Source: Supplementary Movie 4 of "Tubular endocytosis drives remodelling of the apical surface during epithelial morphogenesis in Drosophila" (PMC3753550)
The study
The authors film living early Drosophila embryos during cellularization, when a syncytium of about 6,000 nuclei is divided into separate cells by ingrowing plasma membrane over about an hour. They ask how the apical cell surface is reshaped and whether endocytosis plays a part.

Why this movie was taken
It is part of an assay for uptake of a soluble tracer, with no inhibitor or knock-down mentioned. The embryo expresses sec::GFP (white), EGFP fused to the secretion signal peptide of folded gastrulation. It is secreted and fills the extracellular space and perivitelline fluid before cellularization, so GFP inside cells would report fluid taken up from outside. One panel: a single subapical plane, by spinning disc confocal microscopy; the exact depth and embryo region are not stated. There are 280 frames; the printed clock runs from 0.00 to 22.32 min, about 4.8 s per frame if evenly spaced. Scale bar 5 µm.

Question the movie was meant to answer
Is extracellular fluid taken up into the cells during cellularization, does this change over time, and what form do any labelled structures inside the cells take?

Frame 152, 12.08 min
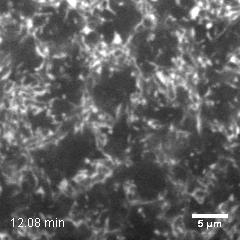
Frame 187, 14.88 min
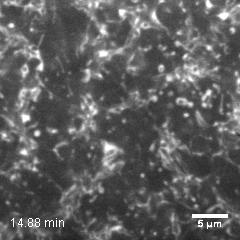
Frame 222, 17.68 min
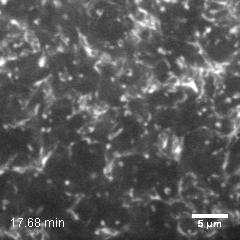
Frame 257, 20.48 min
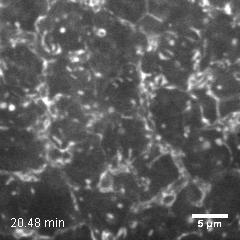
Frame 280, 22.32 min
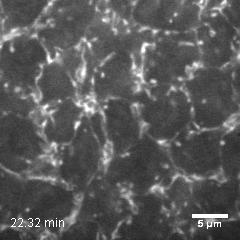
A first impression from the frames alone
Internal bodies fade in place, so acid quenching of EGFP may hide real accumulation. My notes record two compact bodies that held position for tens of seconds and then dimmed without visible travel, the left-hand one by about 14.40 min and the upper one after about 20.64 min. I read such losses as recycling or movement out of plane. EGFP also loses fluorescence at low pH, and endosomes acidify. Dimming in place fits acidification at least as well. If so, the falling counts and apparent lack of storage would understate retained fluid, and the time to fading would be a rough maturation clock. Vertical movement could look the same. Acidification is inference, since one plane and one pH-sensitive tracer cannot show it.

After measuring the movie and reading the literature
Fading bodies: leaving focus likelier than acid
Fluid-filled fluorescent bodies in a fly embryo do dim almost in place, but they appear in place just as fast and side views show such bodies moving through the cell, so drifting out of the thin focal slice is likelier than acid dimming of the GFP, although no test here could separate the two directly.

The test that would decide this, a z-stack or a pH-insensitive tracer in the same bodies, cannot be run on this movie. What follows weighs indirect evidence from one embryo, plus three bodies in side views.

The fading is real in 2 of 2 named bodies. The left one stays within about 0.7 µm while its amplitude falls from 224 to 84 in some 19 s. The upper one loses 72% in one frame.

The stills did not bring out that these bodies also appear in place. The left one rose about as fast as it fell. Over the last 130 frames, 90 exits and 94 entries have nearly the same shape: exits fall to 0.49, 0.39 and 0.32 of peak, and entries read backwards give 0.49, 0.39 and 0.31. A thin slice predicts this. Acid maturation does not, unless filling and quenching happen to be equally fast. About 46 of 71 exits widen, as defocus predicts, but about 25 do not, and of three fades I fitted only the upper body widens. A body is seen near the site after 34 of 88 losses, twice the shifted-time rate, though some may be new arrivals; only 5 of 42 unbroken tracks dip and recover.

In the wild-type side view, the one body I could follow stays bright for about 200 s while moving, across near-disappearances that make its identity an inference, and then dims. The paper reports basal movement of such vacuoles (Fig. S4), but also a Rab5 group that persists apically. Fluid endosomes in a fly cell line reach pH 6.5 at 30 s and about 6.0 at 2 min. With an EGFP pKa of 6.0, that predicts moderate loss over minutes, not 72% in 4.8 s. This is arithmetic across cell types.

Against this reading, 2 of 2 bodies in the Rabankyrin knock-down side view dim over 200-250 s by more than the tissue does. Slow acidification fits; so do bleaching, dilution, fission and partial exit from the projection.

The premise of falling counts is not in the paper, whose counts rise and plateau (Fig. 2j). Isolated bodies here peak, dip and stay above their early level.

I put movement or reorientation out of the plane at about 75% for the fast fades and acid at about 12%. The cause remains untested. Acid sensitivity of GFP is a known caveat, and fluid endosome acidification in fly cells is published (PMC2728541), so little is new. Figs 6 and 7, which include sec::GFP panels, were not opened as images.

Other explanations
1. Acid quenching as the main cause of the fast fades: about 12%. For: EGFP pKa 6.0; Drosophila S2R+ fluid endosomes pH 6.5 +/- 0.3 at 30 s and about 6.0 at 2 min; 2 of 3 fitted fades at constant width. Against: with Hill slope 1, EGFP keeps about 76% at pH 6.5 and 50% at pH 6.0, so 72% loss in one 4.8 s frame needs a larger, faster drop; losses mirror gains. The S2R+ figures come from another cell type and route, so this argument is indirect.

2. Recycling, fusion or re-tubulation: about 8%. Tubules do become rings and dots. Not separately tested.

3. Sideways movement or tracking error: about 4%. Explains some short tracks, and perhaps the bright left body lost at frame 186, but not the two named bodies.

4. Photobleaching: about 1%. Field mean falls 107.9 to 91.5 over 22 min, far too slow.

Not exclusive: a slower acid component over minutes, about 35%. In 2 of 2 RNAi bodies, peak fell 202 to 60 and aperture signal 18995 to 2746 in 250 s, and peak 218 to 152 and aperture 13586 to 6701 in 200 s; tissue 95th percentile fell about 22% and 16%. Leaving the 5 µm projection, bleaching, dilution or fission fit too, and the genotype is a knock-down.

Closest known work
Nearest opened: PMC2728541. Drosophila S2R+ fluid endosomes measured at pH 6.5 (30 s), about 6.0 (2 min), about 4.4 (45 min). Same: fluid carriers in fly cells acidify with age. Differs: cell line, dynamin-independent route, ratiometric dextran.
PMC3753550 (source, opened): same movie; basal movement, no quenching test.
PMC6032295 (opened, passages): EGFP pKa 6.0, acid quenching.
PMC3931630 (opened, passages): acid quenching as a pitfall, mammalian lysosomes.
PMC12310002 (opened, one passage): quenching in multivesicular bodies as a possible confound for tagged Dpp, wing disc.
PMC4207750 (abstract only): EGFP still fluoresces near pH 6.
Left as new: only the entry/exit symmetry measured for this one movie, a technical point.

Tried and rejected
Drift, repeated frames and bleaching as causes: rejected. Fade time as a maturation clock: no support, since 974 of 1453 bright tracks last one frame, partly through tracking limits, and time before and after peak is alike (means 2.8 and 2.7 frames, 42 tracks). Width change as the discriminator: inconclusive (1 of 3 fitted fades widens). Automatic following in the RNAi movie failed through saturation and lost targets, replaced by aperture photometry, whose first values are still partly saturated. In the wild-type side view two fits (frames 45 and 50) are inflated by a neighbouring membrane. Isolated-spot counts do end lower than their maximum (24.7, then 21.8, 16.0, 19.6, 20.0 per frame), above the early 10.3-15.1. Other searches listed no sec::GFP acidification test in this embryo; absence from a title search is weak evidence.

